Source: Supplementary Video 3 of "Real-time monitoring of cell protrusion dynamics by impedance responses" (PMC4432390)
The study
The authors follow how cultured cells change shape and adherent area after a growth factor is added, comparing live microscopy with electrical impedance readings from cells seeded on electrodes, with and without drugs.

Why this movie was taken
It is a drug-treatment test. MCF10A cells (non-transformed human mammary epithelial line) stably express LifeAct-GFP, which labels actin filaments (shown in grey; brighter means more label near the glass). They were deprived of EGF for 6 hours and treated with 1 µg/ml Cetuximab, an antibody against the EGF receptor, from one hour before EGF and throughout filming. EGF (5 ng/ml) is added at t = 0 on the printed clock. Single panel, TIRF microscopy, evanescent field depth 90 nm, so only the part of the cell close to the glass is seen. One image every 20 s, from -60 s to 1120 s; the file repeats images, so many consecutive frames are identical. Scale bar 10 µm.

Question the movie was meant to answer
With Cetuximab present, what do the cell's edge, adherent area and actin do before and after EGF is added?

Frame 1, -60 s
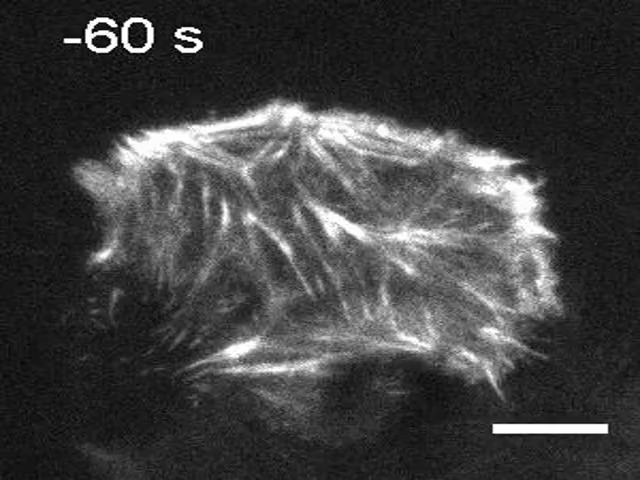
This MCF10A cell is spread on glass in a low-EGF state, anchored by contractile actin bundles, with its EGF receptors exposed to Cetuximab. In mammary epithelial cells, EGF normally activates EGFR, which signals through PI3K and Rac to drive Arp2/3-dependent branching of actin. The new filaments push the membrane outward as lamellipodia and ruffles, and adherent area can grow within minutes. Cetuximab occupies the receptor's ligand-binding region, so the EGF due in 60 s should find few receptors to activate. The test is whether the edge still responds.

LifeAct-GFP marks straight bundles crossing the basal surface, probably stress fibres ending at adhesions, and thick bundles along much of the margin. One long margin curves inward along a bundle between anchored corners, as expected of an edge under myosin tension, though myosin and adhesions are unlabelled. Short actin spikes and a narrow, uneven actin-rich band line one end of the cell, so the edge may not be fully quiet, but no broad, smooth lamellipodium surrounds it. The faint actin beyond the inward-curved margin could be membrane held slightly off the glass or part of a neighbour. A single frame cannot show whether any edge is advancing or retracting; the frames before EGF will set that baseline.

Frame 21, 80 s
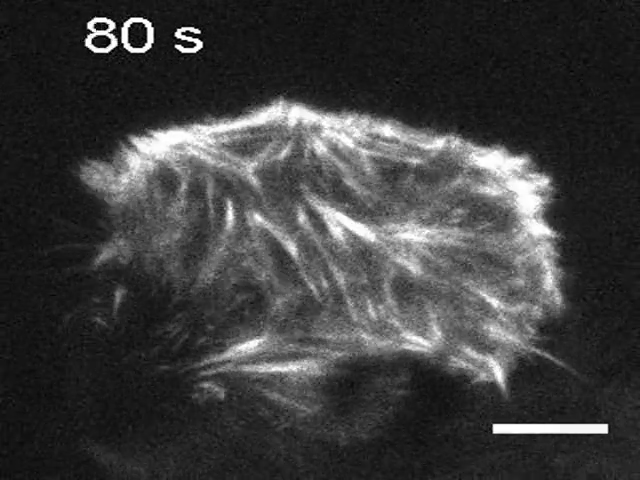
The cell largely holds its shape through EGF addition: 80 s in, no broad lamellipodium has formed, and the main bundles and the inward-curved margin keep their positions relative to each other, so adhesions and tension are probably intact. That fits Cetuximab blocking the receptor, but it is early, since EGF-driven ruffling in other epithelial cells often takes one to several minutes.

The actin-rich end is still remodelling. The lower part of its patchy, looped band becomes a thinner, more continuous rim without moving outward: the whole cell shifts by about 0.4 µm as EGF is added, and the lower rim shifts no further than the stress fibres do. Higher up, short points reach at most about half a micrometre farther out. A spike at the neighbouring corner has lengthened by roughly 3 µm, probably by filopodium-like polymerization. Fine fibres also show beyond the opposite end from 20 s; these could be filopodia or retraction fibres, or were simply revealed by refocusing after the blur at 0 s. Local, unsynchronised changes like these look more like basal actin turnover than a whole-cell EGF response, though weak residual signalling is possible.

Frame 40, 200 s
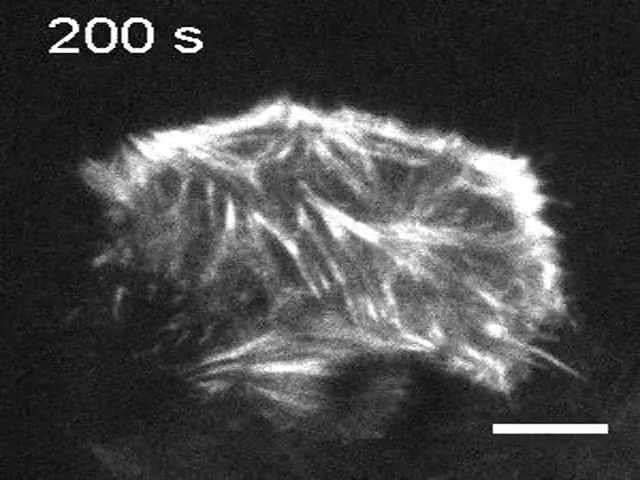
More than three minutes into EGF, the cell still builds no broad lamellipodium, and its total adherent area stays within a few per cent of where it began. With the interior stress fibres and inward-curved margin also in place, this strengthens the case that Cetuximab is blunting the receptor's drive to Rac and Arp2/3.

The actin-rich end is not idle. At its upper shoulder two parallel LifeAct-GFP strands merge into one thick band by 140 s while the membrane there draws back by up to about 0.9 µm. The total label in the shoulder, relative to the cell interior, hardly changes, so existing filaments are probably being compacted by rearward flow more than newly assembled. Fine spikes also flicker from the rim.

The opposite happens at the rim's lower end. Between 100 and 140 s it sends a spike into the cleft that separates it from the spike-bearing corner, where a shorter spike points back toward it. This is local protrusion through bundled filaments. The long corner spike persists, and the bundle at the adjacent tip becomes blunter by 200 s. At the opposite end, a pointed bundle breaks into weaker patches and the fine fibres beyond it fade, so small anchorage sites are probably turning over, although the adhesions are unlabelled.

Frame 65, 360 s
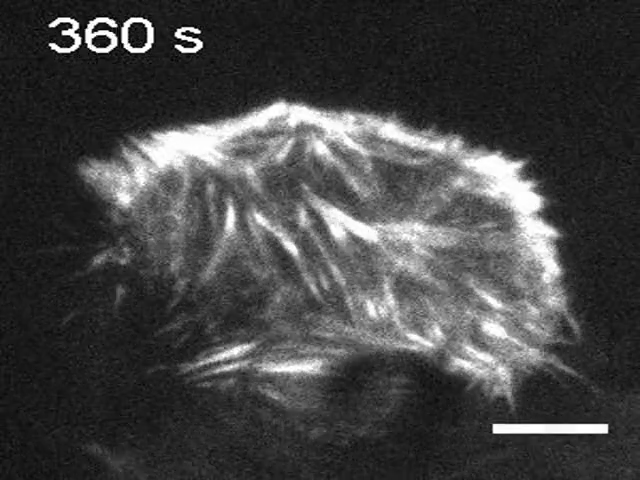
Six minutes into EGF, the cell still makes no broad lamellipodium and its total adherent area is unchanged, so Cetuximab probably continues to limit EGFR's drive to Rac and Arp2/3. Most central stress fibres hold their places, arguing against wholesale loss of adhesion.

Protrusion is instead small and local. The cleft between the lower end of the actin-rich rim and the neighbouring corner is closing: spikes from both sides lengthen until they nearly meet by 360 s, and faint LifeAct-GFP spreads between them. Since -60 s the ground gained here is less than 2% of the cell's footprint. Parallel filament growth, perhaps by formins or Ena/VASP, would explain the spikes; a little branched actin may be filling the web, or membrane may be settling onto the glass. The rest of the rim becomes more toothed, with points gaining well under 1 µm. At the corner, the blunt tip grows a fine spike from 220 s, while the older long spike thins and reaches farther out.

Behind the upper rim, an oblique strand now stands out against the interior from about 320 s, so filaments are probably aligning between the rim and the central stress fibre. Along the inward-curved margin, bundles near one anchor shift slightly outward and separate, so that anchorage is probably being remodelled. Fine fibres at the opposite end are visible again from 300 s, just after focus blur, so their earlier fading may not have meant lost anchorage.

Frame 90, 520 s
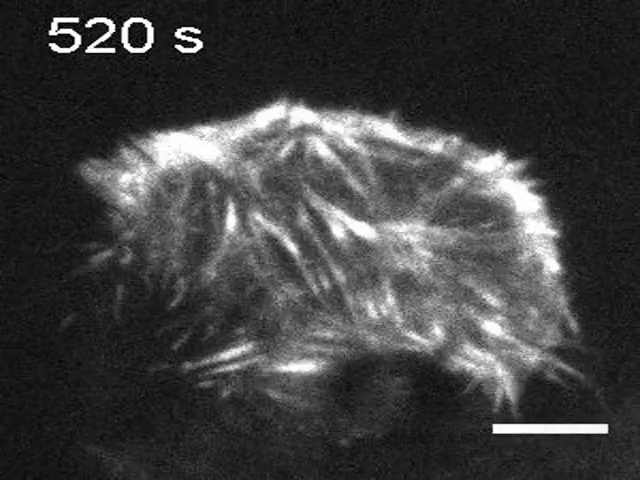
Nearly nine minutes into EGF, the cell still holds its total adherent area and builds no broad lamellipodium. In the same study's EGF-only movie, a cell shows a rounded lamellipodium by 60 s and roughly doubles its footprint within five minutes, so a merely late response looks much less likely here than blocked EGFR signalling, although that compares one cell with one cell.

The cleft between the rim's lower end and the spike-bearing corner has now largely filled. From about 440 s a continuous, dim LifeAct-GFP sheet lies between the spikes that bounded it, so this corner does gain a small web of basal membrane. Local branched assembly, or membrane settling between two anchored spikes, could produce it without a whole-cell signal.

Spike remodelling goes on beside it. From about 420–440 s the blunt tip carries two or more fine spikes instead of one, and another thin spike lies beside the long one. The long spike is thicker near its base, with its curved outer part seen at 420–500 s and faint at 520 s. Parallel filaments are probably assembling and bundling here.

Elsewhere the rim stays toothed with little net gain, so polymerization there is probably balanced by rearward flow or disassembly. The central stress fibres keep their positions, consistent with stable anchorage and tension.

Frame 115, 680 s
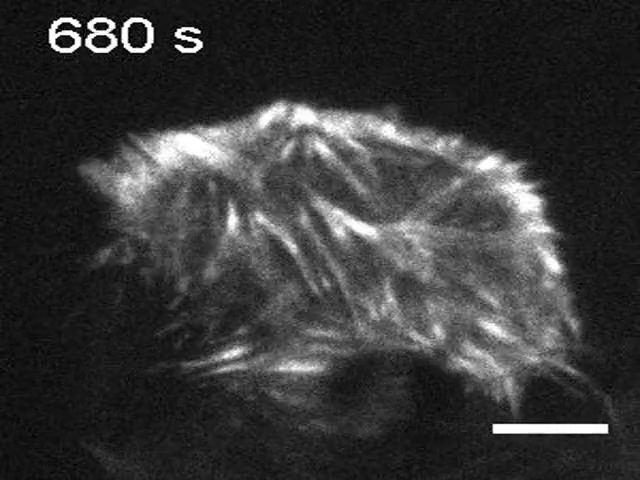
The cell is still not spreading more than eleven minutes after EGF. It has no lamellipodium and no clear gain in adherent area, which continues to fit Cetuximab blocking EGFR's drive to Rac and Arp2/3.

At the actin-rich end, LifeAct-GFP changes from a thick, nearly continuous rim into a narrower row of separate bright teeth, most clearly from 600 s onward, while the outline barely moves. Branched actin is probably thinning between parallel bundles, which may end at small adhesions. Some dimming elsewhere means bleaching or focus could contribute. A radial bundle running inward from this rim also stands out more clearly by 680 s, so actin there may be consolidating into tension-bearing fibres.

At the neighbouring corner, the forked tip is reduced to one dominant spike. The curved distal part of the long spike, faint at 520 s, is clearer from about 600 s, so it had probably lifted from the glass rather than disassembled. Most central stress fibres hold their positions.

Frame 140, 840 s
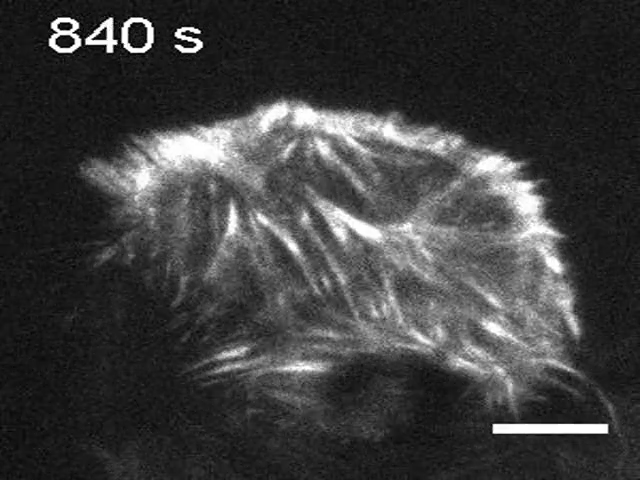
Fourteen minutes into EGF, the cell keeps its outline and adherent area almost fixed and still builds no broad lamellipodium, so a delayed spreading response is now less likely and continued EGFR block by Cetuximab fits best.

Actin instead keeps reorganizing into bundles. At the actin-rich end, the rim's teeth become sharper. The tooth where a radial bundle meets the edge sharpens by 840 s but gains only about 0.3 µm, within the range over which it has fluctuated since the start, so its assembly is probably balanced by rearward flow. The rim just below it creeps out by a similar 0.2–0.3 µm. Behind the rim, the oblique strand that has been visible since about 320 s is becoming better defined toward its inner end, consistent with filaments aligning into a stress fibre or coming closer to the glass.

At the neighbouring corner, the dominant spike weakens and bends, especially after 780 s, while the long curved spike becomes a more continuous arc. At the opposite end, a small isolated actin patch below the broken-up bundle, present since -60 s, is lost by about 760 s, so a minor anchorage site there has probably been released or lifted. These opposite changes suggest local turnover rather than a coordinated EGF response. Most central stress fibres stay in place.

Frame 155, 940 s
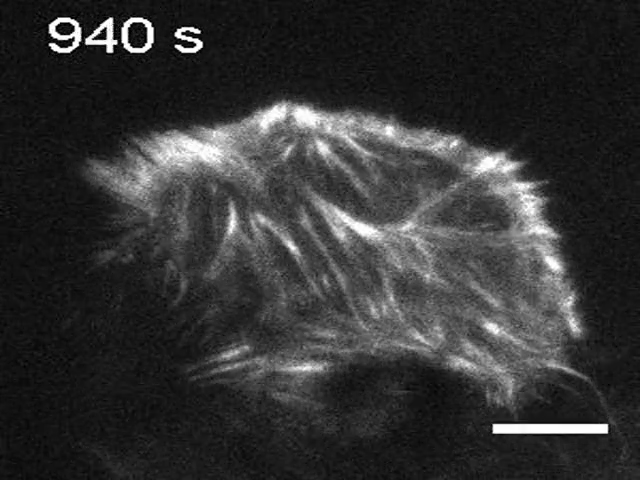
More than fifteen minutes into EGF, the cell still keeps its outline and adherent area and forms no broad lamellipodium, in line with continued EGFR block by Cetuximab.

Behind the actin-rich end, the oblique fibre tightens from a diffuse strand into a thin, straight, continuous line, most clearly at 940 s, with the gain mainly along its inner half. It meets the older radial bundle at a shared point near the tip of a bright central stress fibre, linking the rim to the interior bundles. Filaments are probably aligning and tightening under myosin tension, although a lower diffuse background could also sharpen the fibre.

Edge growth stays local and reversible. A fine spike about 2–3 µm long extends from the rim near the fibre's outer end at 900–920 s and is almost lost by 940 s, so it retracted or left the evanescent field. The tooth at the radial bundle dims and draws back by about 0.3 µm, returning to its earlier position, so it made no lasting protrusion. LifeAct-GFP dims more widely by 940 s, so bleaching or focus may exaggerate this.

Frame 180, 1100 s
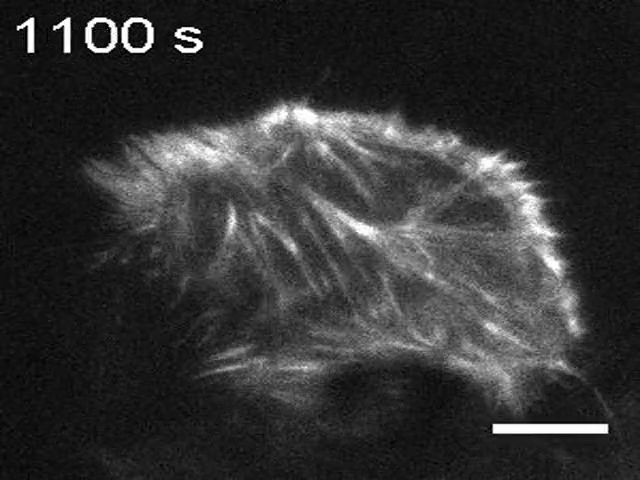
Eighteen minutes into EGF, the cell has still built no broad lamellipodium, and its total adherent area remains close to where it started. Its edge shows local actin turnover but no coordinated EGF response, consistent with sustained EGFR block by Cetuximab. The study's EGF-only cell had roughly doubled its area by five minutes, although with one cell each a poor responder cannot be excluded.

The oblique strand linking the central stress fibre to the actin-rich rim becomes fainter and more diffuse by 1100 s, mainly after 1060 s, while the radial strand beside it stays about as distinct as before. The oblique fibre's sharpening was therefore not lasting consolidation; loosening, disassembly or slight lift from the glass could explain the reversal. On the other side of their junction, separate segments appear to line up into a longer fibre, so filaments there may be aligning along the existing tension.

Filopodium-like spikes keep flickering along the edge: one stands out from the bright upper margin at 980 s and is gone by 1000 s, and others return along the rim between 960 and 1080 s. At the neighbouring corner, the forked tip fills into a blunter wedge, while the long curved spike's outer part becomes faint but can still be traced. The rim's lower part now lies about 1 µm beyond its starting position, whereas the upper teeth have made no lasting gain; assembly there is probably balanced by rearward flow or disassembly.

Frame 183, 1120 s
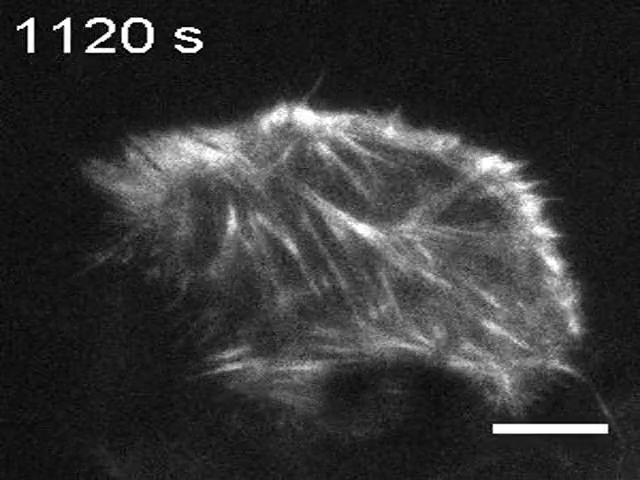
The cell ends the movie as it has behaved throughout: it keeps its total adherent area, builds no broad lamellipodium, and extends mainly fine spikes, still consistent with Cetuximab blocking EGFR's drive to spreading.

A LifeAct-positive spike about 2 µm long shows beyond the toothed rim, and another nearly 3 µm long stands out from the bright upper margin. Neither is clearly new: a rim spike has come and gone at the same place since about 1000 s, and the upper margin showed one at 980 s and again, faintly, from 1080 s. Thin filopodia moving in and out of the evanescent field would explain this better than fresh growth within 20 s.

The oblique fibre stays looser than at 940 s, without clear further change. Central stress fibres and the inward-curved margin hold, so overall tension is probably maintained. The long curved spike's outer part is clearer again, so its filaments probably persisted while its contact with the glass varied.

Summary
In epithelial cells, EGF normally drives EGFR, PI3K, Rac and Arp2/3 to push out sheet-like lamellipodia that enlarge adherent area. With Cetuximab present, this MCF10A cell forms no broad lamellipodium from -60 to 1120 s, and its total area near the glass stays within about 4% of its starting value. Central stress fibres mostly persist, and the inward-curved margin holds between its anchors, so tension is probably maintained.

Actin still turns over locally. The shoulder of the actin-rich rim compacts into a thick band by 140 s while drawing back slightly, then resolves into separate bright teeth from about 600 s. The lower part of the rim creeps out by about 1 µm, and the cleft between it and the spike-bearing corner fills in, mostly between 100 and 520 s; this gains only about 2% of the cell's footprint. The corner grows and loses spikes, including a long curved one that persists despite changes in visibility. An oblique fibre behind the rim emerges from about 320 s, sharpens by 940 s and loosens after 1060 s. LifeAct-GFP also dims, especially at the opposite end, where bleaching, lift from the glass or actin loss are hard to separate.

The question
Largely answered for this cell. Before EGF it has stress fibres, an actin-rich edge and short spikes (-60 s). After EGF it shows no rapid, coordinated spreading: 200, 680, 940 and 1120 s all lack a broad lamellipodium, and basal area is stable. By contrast, the cell in the study's EGF-only movie (Supplementary Video 1) shows a rounded lamellipodium by 60 s and roughly doubles its footprint by 300 s. The edge here is not inert; its spikes, teeth, filled cleft and slow local advance could reflect basal activity or weak residual signalling. This fits Cetuximab blocking EGFR, since cetuximab and EGF bind overlapping sites on the receptor (PMC7952593), but one cell per condition and a one-minute baseline cannot prove it. TIRF reports only the membrane near the glass, so dorsal ruffles would be missed and dim areas at the opposite end make area loss there uncertain.

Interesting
First, the thick bundle running along the upper margin, opposite the inward curve (-60 s), gives way to a broader band of short oblique bundles by 680–1120 s. Contractile actin may be reorganizing into separately anchored fibres; confidence is moderate, because focus affects bundle sharpness. Image paxillin and myosin II together, with and without Cetuximab.

Second, the long spike's visible tip lies about 8 µm farther out at 940 s than at 200 s, along a curved path. It is probably a filopodium growing without Rac-driven sheets, since its base does not retract; confidence is moderate, because it may partly have settled onto the glass. Image a membrane marker by epifluorescence and inhibit formins.

Third, two spikes facing each other across the cleft beside the rim lengthen from 100 s, and a dim actin sheet fills the space between them by 440–520 s. Filopodia may template local sheet growth even when EGFR is blocked; confidence in the filling is high, but low in its cause, since membrane could have settled onto the glass. Film an Arp2/3 marker in Cetuximab-treated cells without EGF, and add CK-666: basal branched assembly should fill such clefts without EGF and stop with the inhibitor.

